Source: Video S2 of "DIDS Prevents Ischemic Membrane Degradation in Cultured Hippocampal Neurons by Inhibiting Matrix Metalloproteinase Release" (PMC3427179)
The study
The authors expose cultured mouse hippocampal neurons (the HT22 cell line) to stress treatments, including a solution that mimics the fluid around cells near a stroke, with or without the anion channel blocker DIDS. They examine the cells' attachment to the growth surface, their plasma membranes and matrix-degrading enzymes.

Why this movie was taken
It is one of three time-lapse movies of HT22 cells, the others showing normal growth medium and ischemic solution plus DIDS. Here the cells are in ischemic solution (high potassium, low sodium and calcium, added glutamate, pH 6.5, 1.5% oxygen, 15% carbon dioxide) without DIDS, at 37°C. Single panel, differential interference contrast (transmitted light, greyscale), with no fluorescent marker. One frame every 5 min in a recording described as 24 h; the red printed clock (h:min:s) runs from 0 to about 22 h 20 min in this file. Scale bar 180 µm.

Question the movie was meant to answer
What, if anything, happens to the appearance and behaviour of the cells during about a day in ischemic solution, and when?

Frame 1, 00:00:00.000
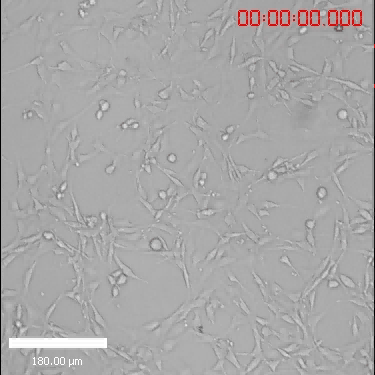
HT22 cells are dividing, immortalised mouse hippocampal cells that grip the dish through integrin adhesions to matrix and pull against those anchors with an actin cytoskeleton, which keeps them stretched. Holding that shape takes ATP, ion gradients that set cell volume, and a balance between making matrix and digesting it with secreted proteases. The ischemic solution strains all of these: high potassium should depolarise the membrane and promote ion and water entry, low oxygen limits respiration, acid disturbs enzymes and channels, and low calcium can weaken adhesion. In other work, glutamate harms HT22 cells mainly by blocking cystine uptake and depleting glutathione, rather than through receptors. Anion channels remain open to act here, since no DIDS is present.

At the clock's zero most cells are still anchored and under tension: they are spindle-shaped or polygonal, with tapering processes that meet neighbours in a loose network around cell-free patches. A minority are round and bright-edged, singly or in small clusters, meaning they stand tall with little spread contact. These could be dividing, poorly attached or already dying, and one frame cannot separate these. They set the baseline: widespread rounding, swelling, blebbing or detachment beyond this minority would signal injury.

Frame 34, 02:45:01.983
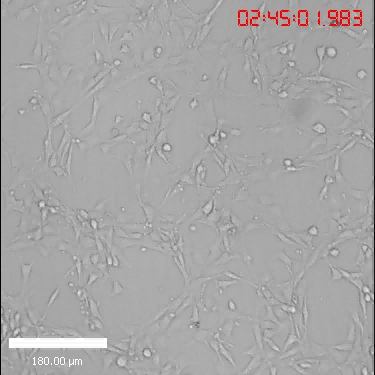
The HT22 cells still have working adhesion and motility nearly three hours in. Most remain stretched and have crawled to new positions, redrawing the network, which requires adhesions to form and release while actin and myosin pull, so enough ATP is being made. With little oxygen, glycolysis probably supplies much of it.

Some of the round minority now look mitotic. At the upper right, one round cell stays single to about 55 min, is a close pair of smaller cells by 1 h 20 min, and the pair is flattening by 2 h 20 min. A second, lower down, becomes a knobbly cluster by 30 min and elongated, attached cells by about 1 h 50 min; blebbing also occurs at normal cytokinesis, so I read this as probable division rather than death. Other round cells persist for hours and remain unexplained.

No widespread swelling, rounding or detachment has appeared, so any ionic or redox stress is still being compensated or has not yet reached the cytoskeleton.

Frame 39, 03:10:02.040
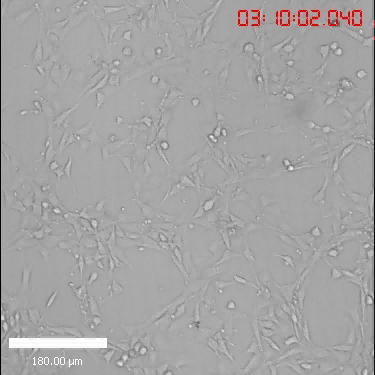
HT22 cells are still completing division after three hours in ischemic solution, so spindle, contractile ring and re-adhesion machinery all work. In the upper right, one round cell becomes a tight pair by 2 h 50 min. Below it, another round cell is single at 2 h 55 min and two separated cells at 3 h; by 3 h 10 min those daughters are putting out processes. This rapid re-spreading supports my earlier reading that part of the round minority is mitotic. Other cells have rounded since 2 h 45 min, perhaps entering mitosis, though their fate is not yet visible.

Between the two dividing cells, a long spindle cell holds its shape until 3 h 5 min, then is gone five minutes later, with a knobbly mass near its former far end. It probably lost its anchors and recoiled under its own actomyosin tension, perhaps with blebbing. That may be early injury, but one cell in one frame cannot exclude ordinary retraction or mitotic rounding. The population remains largely attached.

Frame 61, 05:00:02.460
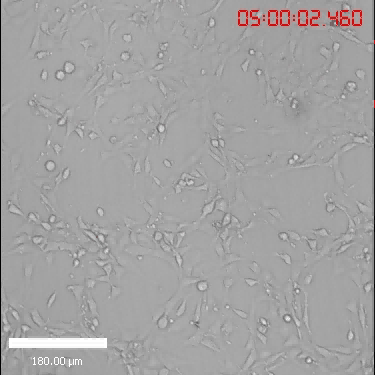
HT22 cells keep cycling through five hours, while a few lose anchorage without recovering. Left of centre, a large round cell at 3 h 45 min is a close pair by 4 h 5 min, a time course that fits mitosis. Several other large cells have since rounded up, most clearly two neighbours at upper left. Mitotic entry is likely, but osmotic swelling or adhesion loss could look similar until they divide or re-spread.

The knobbly mass from the earlier recoil remains irregular past 3 h 45 min, then compacts by 4 h 5 min into a rounded body beside small beads, and is still unspread at 5 h. That favours local injury, probably blebbing or fragmentation, over mitosis. A round pair along the strand below it also fails to flatten for almost two hours.

Some multicellular strands at lower right have thinned and their cells look shorter, perhaps as adhesions weaken or through ordinary migration. Most cells remain attached, so damage is still scattered.

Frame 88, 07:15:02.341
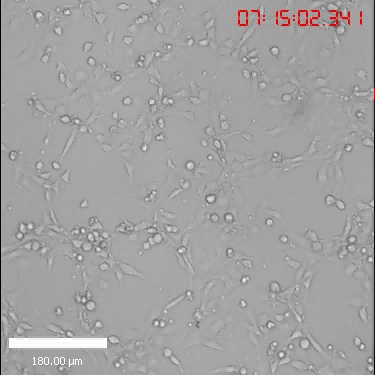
HT22 cells are now losing spread contact faster than they regain it, so the balance is shifting toward weaker anchorage. Rounded, bright-edged cells are more numerous in most regions. At left of centre, stretched cells seen at 6 h 10 min are drawn into a crowded group of round cells by 6 h 30 min, and many are still round at 7 h 15 min. Actomyosin is probably pulling against failing adhesions; low calcium, acid, redox stress or matrix digestion could each contribute, and the movie cannot separate them. Most of these cells look compact rather than swollen.

Division still accounts for some rounding. Below centre, one large round cell is a pair by 5 h 45 min and its daughters are spreading by 6 h 10 min. A neighbour stays round from 5 h 20 min to 6 h 30 min, turns knobbly by 6 h 50 min and is a round pair by 7 h 15 min, probably a blebbing cytokinesis.

Other knobbly cells, including one at the end of a strand, show no clear pairing or re-spreading, so membrane blebbing from injury is likely. Many strands remain anchored.

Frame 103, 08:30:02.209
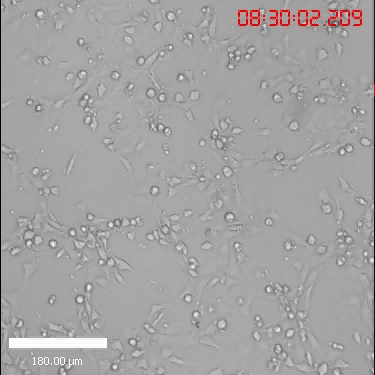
HT22 strands are now losing their anchors in abrupt, local steps, and the recoiled cells mostly do not recover. In the upper-central strand, cells stretched at 7 h 15 min collapse by 7 h 30 min into a knobbly, beaded mass; it then tightens into a few round cells, still unspread an hour later. The strand to its left holds until about 8 h 10 min, then retracts into a stack of round cells by 8 h 20 min. Such speed suggests stored actomyosin tension overcoming weakened adhesions, while the beads are probably blebs or fragments.

The shift is not purely one-way: several rounded cells in the crowded left group become angular again by 7 h 50 min, so some adhesions re-form. A knobbly cell right of that group smooths into a single round cell by 7 h 30 min without flattening, so blebbing can subside without recovery.

Other round cells seem to fail at the membrane. Left of the central strand, one is bright until 7 h 55 min, then its bright centre goes while its rim widens, leaving a faint halo around a small remnant by 8 h 30 min. A second, further left, fades between 7 h 30 min and 8 h 5 min, and one in the left group by 8 h 20 min. Widening while paling fits swelling and loss of contents better than flattening, though no dye confirms it.

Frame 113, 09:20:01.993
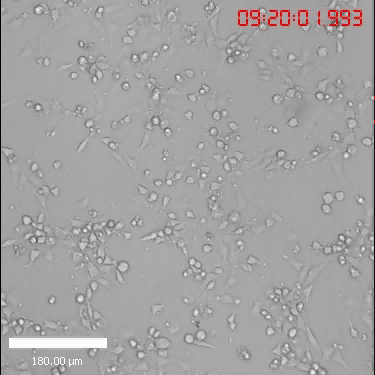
The HT22 network is breaking into shorter, compact cells as anchorage keeps failing. In the central strand, processes stretched at 8 h 30 min shorten from about 8 h 40 min, leaving mostly separate small polygons and round cells by 9 h 5 min. An elongated cell near the top holds until about 9 h 10 min, then is part of a row of round bodies by 9 h 20 min, consistent with another tension-driven recoil.

Loss of attachment is also progressing to surface damage: the left stack that retracted around 8 h 20 min has partly become a knobbly cell with beads by 9 h 20 min, probably blebbing or fragmentation rather than recovery. Below the central strand, a large round cell loses its bright centre between 9 h 5 min and 9 h 20 min inside a spreading faint outline, so its membrane has probably failed.

A tapered cell at lower left rounds by 8 h 40 min and stays unusually large and undivided. Mitotic arrest or osmotic swelling could explain it; the movie cannot yet separate them.

Motility survives in some cells: left of centre, spindle cells still shift position, and one extends toward the earlier beaded group, so ATP supply has not failed everywhere.

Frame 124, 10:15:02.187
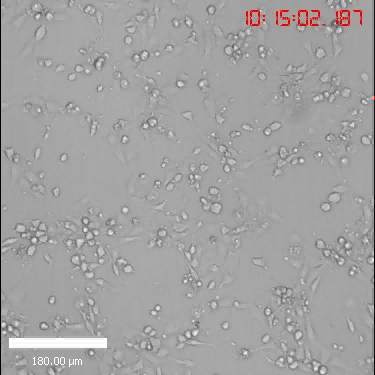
The HT22 population still divides at ten hours, but injury continues alongside it. The unusually large lower-left cell stays round until 10 h, is notched at 10 h 5 min and is a separating pair by 10 h 10 min, about an hour and a half after it rounded. That resolves my earlier question: it was a slow mitosis rather than lasting arrest or simple osmotic swelling. A sphere beside it that formed around 9 h 40 min also splits by 10 h 10 min, so the delay is not shared by every dividing cell.

Elsewhere, a spread polygonal cell below the central gap contracts between 9 h 30 and 9 h 40 min, turns knobbly, and ends as two small round bodies. Pairing alone would suggest division, but the abrupt, irregular collapse makes blebbing or fragmentation likelier. At lower left, a round cell bright until 9 h 20 min loses its bright centre by 9 h 35 min while its rim moves outward, and is a faint remnant by 10 h 15 min. That is swelling with loss of contents rather than spreading, so membrane rupture is probable, though unproven without a dye.

Adhesion is not lost everywhere: by 9 h 50 min a long spindle cell stretches along the strand beside a rounded group, so some cells can still rebuild or hold anchors.

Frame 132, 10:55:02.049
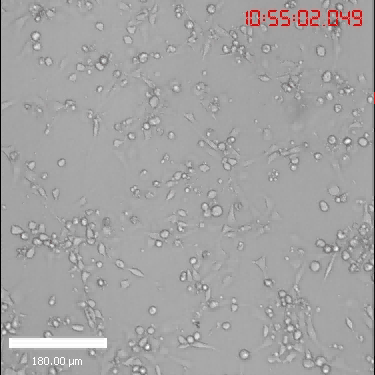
HT22 cells are diverging sharply: some divide and re-spread while neighbours in the same bath collapse and break up, so ischemic injury is not synchronous. At upper left, an elongated cell rounds by 10 h 30 min and is a separating pair by 10 h 50 min, a mitosis of ordinary speed.

Right of centre, two touching cells show both outcomes. The tapered one pulls away from about 10 h 30 min and flattens until it is faint, still re-spreading. Its round partner pales in place, and by 10 h 55 min is a dim rounded outline holding a bright speck, so its membrane has probably failed.

Re-anchoring also occurs nearby: a knobbly cell in the central-right strand loses its rounded outline by 10 h 30 min, and low, elongated cells occupy its place by 10 h 50 min. Just below them, an irregular mass becomes a loose cluster of small beads that persists, favouring fragmentation, perhaps apoptotic.

Farther right, a spread cell contracts beside a large one from 10 h 20 min and is knobbly by 10 h 35 min, probably blebbing after adhesion loss. Its large neighbour rounds off and pales by 10 h 50 min; since it stays smooth and circular instead of gaining processes, swelling with loss of contents is likelier than flattening.

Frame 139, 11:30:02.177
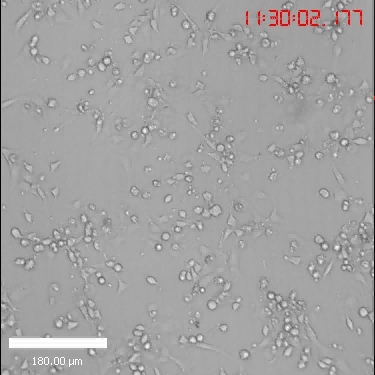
Some HT22 cells lose anchorage here in two steps, a slow withdrawal of their processes and then a sudden collapse. Above the lower-right strands, a triangular cell has drawn in its arms to a compact taper by 11 h 10 min, holds until 11 h 25 min, and is knobbly five minutes later, probably blebbing as the last adhesions give way. Nearby, an elongated cell lets go at its strand end between 11 h 5 and 11 h 15 min and shortens toward its far end, yet remains a flattened wedge, so losing one anchor need not be lethal.

The low, elongated cells I read as re-anchored in the right-central strand have become mostly compact and rounded, so that recovery was brief. The beaded mass beneath has not re-spread, still favouring fragmentation. The two paling round cells end without a spread successor: the large one farther right is only a blurred disc by 11 h 15 min, and the one right of centre shrinks to two small bodies, so both probably lost membrane integrity.

Cell-cycle and adhesion machinery persist: a large round cell beside the right-hand group becomes a small, irregular pair between 11 h 25 and 11 h 30 min, probably cytokinesis, and another round cell near the right edge has elongated and flattened.

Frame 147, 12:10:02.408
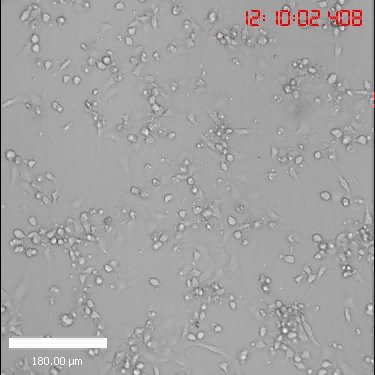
HT22 anchorage keeps failing locally, while motility and division continue close by. In the upper-right cluster, angular cells shorten by 11:45 and form a row of round, beaded bodies by 11:50 that has not re-spread, probably blebbing or fragmentation. The spindle cell below them keeps its taper until about 11:55, then is lost among compact bodies by 12:05, again resembling recoil from a failed anchor. Two arm-bearing cells in the strand right of centre have also rounded up. Rounding alone does not show death; these could still divide or re-anchor.

At upper left, a single round cell has become a close pair, probably mitosis. Beside the central strand, a cell is stretched outward by 11:45 and stays so, and near the right edge another extends a long, thin process, so actin-driven protrusion and new adhesion remain possible. Small rounded cells beside the right-hand group have become angular and flatter, showing some re-spreading. The injury therefore remains uneven, with no population-wide swelling or simultaneous detachment.

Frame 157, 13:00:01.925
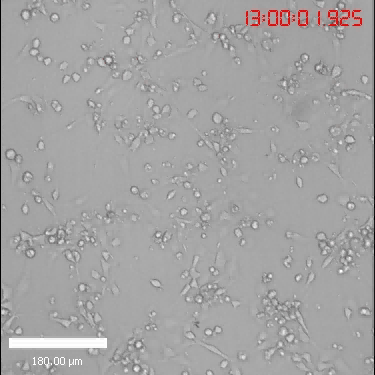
The HT22 cells still use adhesion in both directions, with crawling and re-spreading continuing a few cell lengths from collapse. Left of the right-hand group, a spindle cell leaves a cluster by 12:20, drags a long tail as it crawls toward the group, and has shortened by 13:00, so it can still protrude, pull and release its rear. Its former neighbours separate, and one becomes tapered. A small irregular cell nearby flattens into a wedge by 12:45, so an irregular outline is not always terminal. At lower left, a large round cell gives way to flatter, angular cells, probably re-spreading daughters.

Other anchors fail. A polygonal cell beneath that wedge elongates at 12:50, then is knobbly by 13:00, probably blebbing after losing its grip. The strand above has condensed into beads and round bodies by 12:45, consistent with retraction and possible fragmentation.

A large, smooth round cell appears above the central strand by 12:50; mitotic entry or swelling could explain it.

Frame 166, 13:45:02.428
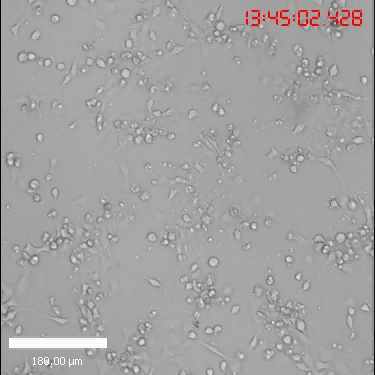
HT22 cells still complete mitosis and rebuild adhesions nearly fourteen hours in, while neighbouring cells retract, bleb or lose their contents. The large round cell above the central strand stays single through 13:20 and is a clear pair by 13:25, about half an hour after rounding, so mitosis, not swelling, explains it. Another sphere, in the row to its left, forms by 13:10 and is two cells by 13:30. At upper left, two round cells become tapered spindles, and several compact cells above the central gap turn angular, showing that rounding remains reversible for some.

The upper-left pair I took for daughters at 12:10 pales inside a faint halo by 13:20, leaving a granular body and a bright speck. Its membrane has probably failed, so that pairing may have been blebbing or a division whose daughters died.

The long spindle beside the lower-right strand holds until about 13:30, then shortens to a smooth oval by 13:45; without blebs, this could be mitotic rounding as easily as recoil. At that strand's upper end, two cells are rough and granular by 13:45, while a smooth round cell above the right-hand group turns knobbly between 13:40 and 13:45, probably surface injury.

Two more cells become large, smooth spheres, one below centre by 13:15 and one by 13:30; mitotic entry or swelling awaits their fate.

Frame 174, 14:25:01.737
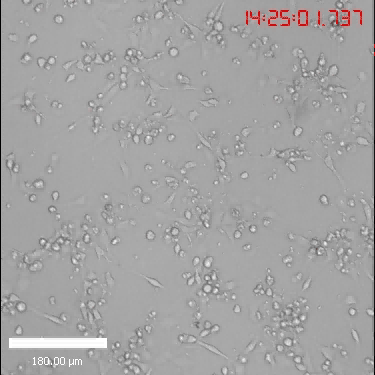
HT22 cells still finish mitosis and re-anchor after 14 hours, so some of the earlier rounding was cell-cycle rounding rather than swelling. The pair above the central strand flattens into a low, tapered form by about 14:10, probably re-spreading daughters. Of the two large spheres, the one in the right-hand group gives way to smaller cells around 14:00, probably through cytokinesis. The one below centre stays single through 14:20, then becomes elongated and irregular, perhaps starting to divide. In the lower-right group, the spindle that had shortened is a smooth sphere by 13:55 and is replaced by smaller bodies by 14:25, so its shortening was probably mitotic rounding, not recoil.

Injury continues nearby. A round cell above the right-hand group, bright at 13:45, becomes a pale rim around a small remnant by 14:00 and is mostly gone by 14:10, probably from swelling and membrane failure. The rough cell at the lower-right group's upper end becomes a few compact bodies, which favours fragmentation. The knobbly cell above the right-hand group drifts, suggesting weak attachment, then smooths to a compact oval by 14:25 without pairing, so completed cytokinesis is unlikely.

Rounded cells in the right-central strand turn elongated and angular, showing renewed adhesion.

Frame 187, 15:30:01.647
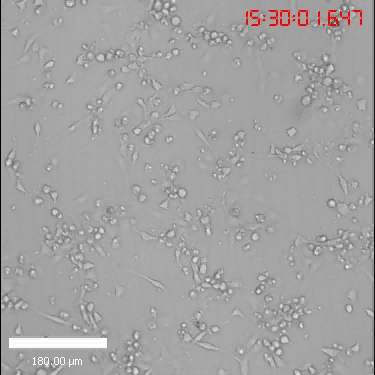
HT22 cells divide and rebuild adhesions in parts of the dish while anchored strands collapse in another, so injury remains local rather than terminal for the whole culture. In the group below centre, a smooth sphere is two cells by 14:30, and another at upper left is a pair by 14:40, both probable mitoses. The large oval cell that might have been starting to divide becomes knobbly by 14:35, then smooths into an oval by about 15:20. I cannot trace two clear daughters, so blebbing that subsided is at least as likely as cytokinesis. Its neighbours lengthen into a tapered strand by 15:30, and a compact cell below them slowly flattens into a wedge, both implying renewed actin-driven spreading.

At upper centre, long cells lose their processes and leave a row of round bodies, resembling the earlier recoils. A spindle above the lower-right group contracts to a compact oval within ten minutes, then pales; a faint, elongated outline lies there from about 15:05, so it may have flattened again, although loss of contents is possible. Near the centre, a large sphere present by 15:00 shifts roughly 55 µm in half an hour while staying round, probably drifting with little attachment; mitosis or swelling remains possible.

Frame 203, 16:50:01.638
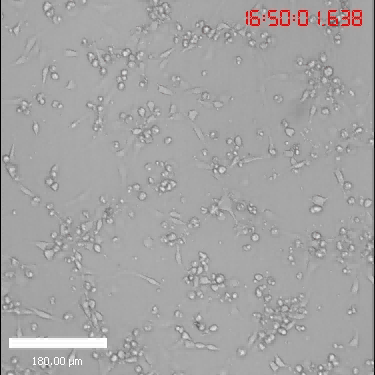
HT22 cells continue to trade adhesion for rounding without a uniform outcome, and two earlier readings shift toward recovery. The drifting central sphere stays round to 16:20, then several small cells occupy its place from 16:25, so mitosis now seems likelier than simple detachment. At upper centre, where round bodies had replaced long cells, spindle and wedge-shaped cells stretch again from about 16:10, suggesting partial re-spreading.

Below centre, the rebuilt strand shortens into compact polygons and spheres by 16:10, so that recovery was brief. An oval cell at its top rounds up by 16:25 and is replaced by irregular small bodies between 16:40 and 16:50; cytokinesis or blebbing would fit.

Just above, a broad cell with a long trailing process appears by 16:50, probably a very flat cell thickening or crawling in. Right of centre, strand cells have dispersed, some extending long arms, so actin-driven motility persists. The strand near the right edge loses its tapered cells, leaving mostly round bodies, consistent with further anchorage loss.

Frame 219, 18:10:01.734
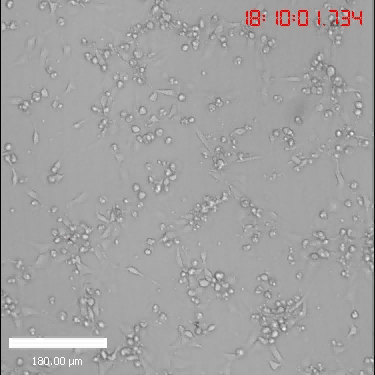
Two HT22 cells lose their spread shape here and end differently. The broad cell with the trailing process was probably a flat cell thickening as it let go rather than one crawling in. By 17:10 it is a sphere clearly larger than its neighbours and stays smooth to 18:00; at 18:05 it is lobed, and by 18:10 a beaded, irregular mass occupies its place. Nearly an hour as a smooth sphere followed by abrupt lobing matches mitosis with a blebbing cytokinesis, as in earlier divisions here, although fragmentation is not excluded.

To the right, a polygonal cell rounds by about 17:15–17:30, pales by 17:45 while keeping a round outline, and is only a faint ghost by 17:55. Flattening should have spread that outline, so swelling and loss of cell contents is probable, as in the round cells that paled earlier in the movie; the anion channels could contribute, but this movie cannot test that.

Near the right edge, another cell rounds by 17:55 and is a clean pair by 18:10, so mitosis still runs at ordinary speed. A wedge-shaped cell farther down shifts upward and changes shape, so some cells also still pull on anchors.

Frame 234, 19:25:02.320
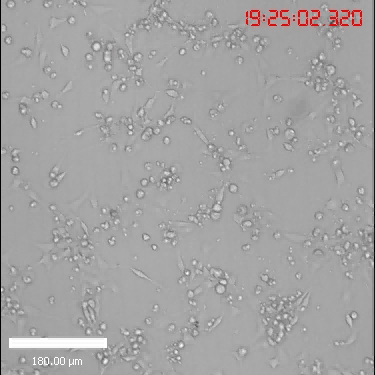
HT22 adhesion is now failing as cell groups contract inward, while some neighbours re-spread. Near the centre, an open ring of cells draws into a tight clump of small round bodies between 18:20 and 18:50 and stays that way. Its cells probably still hold one another while losing the matrix. In the central strand below, the beaded mass of my last note resolves from about 18:25 into separate round cells, and by 19:05 two spheres and a tapered, anchored cell lie there. That outcome favours a blebbing division over fragmentation, although crowding prevents a certain lineage.

Not all surface injury is terminal. A knobbly cell at the lower end of the spindle above that strand smooths to a sphere by about 19:00, so blebbing can subside without re-attachment. A spindle on the strand's right side lets go by contrast, shortening from 19:05 to a smooth sphere by 19:20.

Left of the upper spindle, compact cells become stretched and tapered by 19:25, and a nearby large sphere elongates into a two-lobed body after 19:00, probably mitosis. Right of centre, another large sphere appears by 18:50 and remains undivided; mitotic arrest and swelling are both possible.

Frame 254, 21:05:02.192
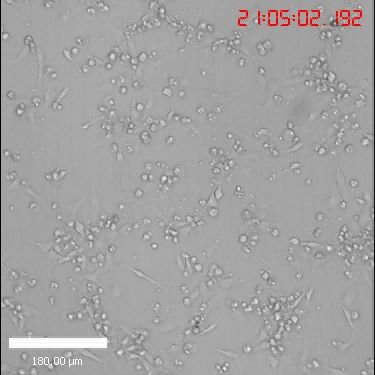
Some HT22 cells still re-anchor after 20 hours while neighbours break down, so the bath has not driven them to one shared outcome. In the group below centre, a large sphere lasts through 19:40 and is replaced by a cluster of small bodies by 20:00. These looked fragment-like, but flat, wedge-shaped cells occupy the cluster by 20:30–21:05, making division and re-spreading likelier. In the short central strand, one sphere draws out into a triangular cell by 20:50, showing that rounding there was reversible too.

Just to its right, a smooth sphere turns into a tight group of beads between 20:00 and 20:15 and is still beaded 50 minutes later. That persistence favours blebbing or apoptotic-like fragmentation over cytokinesis. The spindle cell above the strand holds until about 20:15, then loses its stretched form by 20:30, probably another recoil from failed adhesions.

The dense lower-right clump loosens, yet spindles remain at its edge. An isolated spindle left of centre keeps its shape throughout, so some anchors remain stable.

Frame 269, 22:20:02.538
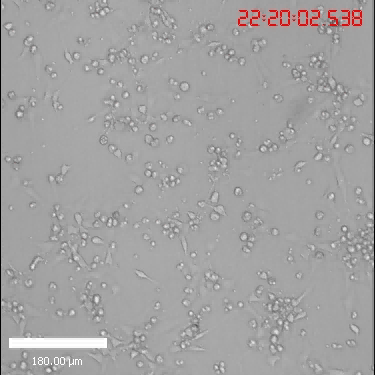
HT22 cells still divide and pull themselves along in the last hour, although the stretched network of the start has largely become scattered round cells and clumps. In the lower-left group, a diamond-shaped cell rounds into a large sphere by 21:20 and gives way to smaller bodies by 21:40; tapered and oval cells lie there by 22:10, probably re-spread daughters. Below centre, a wedge-shaped cell elongates and crawls out of its group by 21:55, so actin-driven traction persists.

The beads beside the central strand, which I favoured as fragmentation, become one smooth sphere by about 21:20, so reversible blebbing fits better. Even so, the cell does not re-anchor. The isolated spindle slowly shortens, and one at the edge of the right-hand group loses its stretched form. A new large sphere at upper centre could be mitotic or swollen.

The movie therefore shows uneven anchorage loss, not synchronous lysis. The elongated share of resolved cells, about half at the start, was near a third at 5 h and under a fifth at 10 h, then only fluctuated, so the culture settles into patchy adhesion instead of losing it steadily. Attributing this to ischemia, or to anion channels, needs the companion movies.

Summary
HT22 cells stay stretched by balancing integrin anchorage against actomyosin tension, which requires ATP and ion homeostasis. At 0 h most were spindle-shaped or polygonal in a loose network. Through about 5 h they crawled, divided and re-spread, with scattered recoils (3 h 10 min) but gradual shortening: the elongated share of resolved cells fell from about half to a third. From about 6 h to 10 h the balance tipped: strands recoiled within 5–15 minutes, many cells rounded, blebbed or beaded, and the elongated share dropped below a fifth. Tension overcoming weakened adhesions fits, with low calcium, acid, redox stress and matrix digestion all possible contributors. From 10 to 22 h loss and recovery coexisted without net recovery. Cells divided (10 h 10 min, 13 h 25 min, 18 h 10 min, probably 21 h 40 min), crawled and briefly re-anchored. From about 7 h 30 min, individual round cells also paled in place, several with a widening rim and a small remnant (8 h 30 min, 9 h 35 min, 14 h 10 min), probably swelling and membrane failure.

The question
The movie shows what happens and when. Rounding spreads mainly between 5 and 10 h, then persists, unevenly and without synchronous lysis. Blebbing is probable in many cells and membrane failure in at least eight or nine, but death is not proven without a dye. In other work on HT22 cells in this solution, 28.6% were TUNEL-positive after 24 h (PMC3618322). Many round cells stay in place, so this is reduced spreading more than wholesale loss from the dish.

The companion movies sharpen this. In growth medium about half the cells stay elongated through 10 h and the dish fills, so early loss of spreading is not a general imaging or culture effect; elongation falls later there too, as cells crowd. In ischemic solution with DIDS, cells round far sooner: few are elongated by 2 h, and the field then barely moves (30-minute image correlation about 0.9, against 0.35–0.5 here). DIDS therefore does not preserve spreading or motility, although the rounded cells mostly remain. That need not reflect anion channels, because DIDS itself causes apoptosis in HT22 cells and did not protect them from ischemic stress (PMC3618322). Each condition is a single movie.

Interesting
1. Cells keep dividing while neighbours collapse. Cell-cycle machinery may tolerate this bath better than adhesion does, or resistant cells may exist. I am confident of divisions to about 18 h and less so later. Tracking lineages with a histone reporter and a death dye would test whether daughters survive.

2. Injury takes two looks. Some knobbly cells become smooth spheres without re-spreading (15 h 20 min; beads at 20 h 15 min, smooth by 21 h 20 min), so blebbing may be repairable. Other round cells swell and pale without returning, within 10 to 30 minutes. Confidence is moderate, since identity can be lost in crowded groups. Membrane and actin reporters with propidium iodide, then return to normal medium, would test it.

3. Groups contract into clumps that hold together (18 h 50 min). Cell–cell contacts may outlast matrix contacts, surprisingly given low calcium; passive crowding is an alternative. Confidence is low. Labelling cadherins and paxillin, blocking N-cadherin, restoring calcium or inhibiting myosin II could separate these.

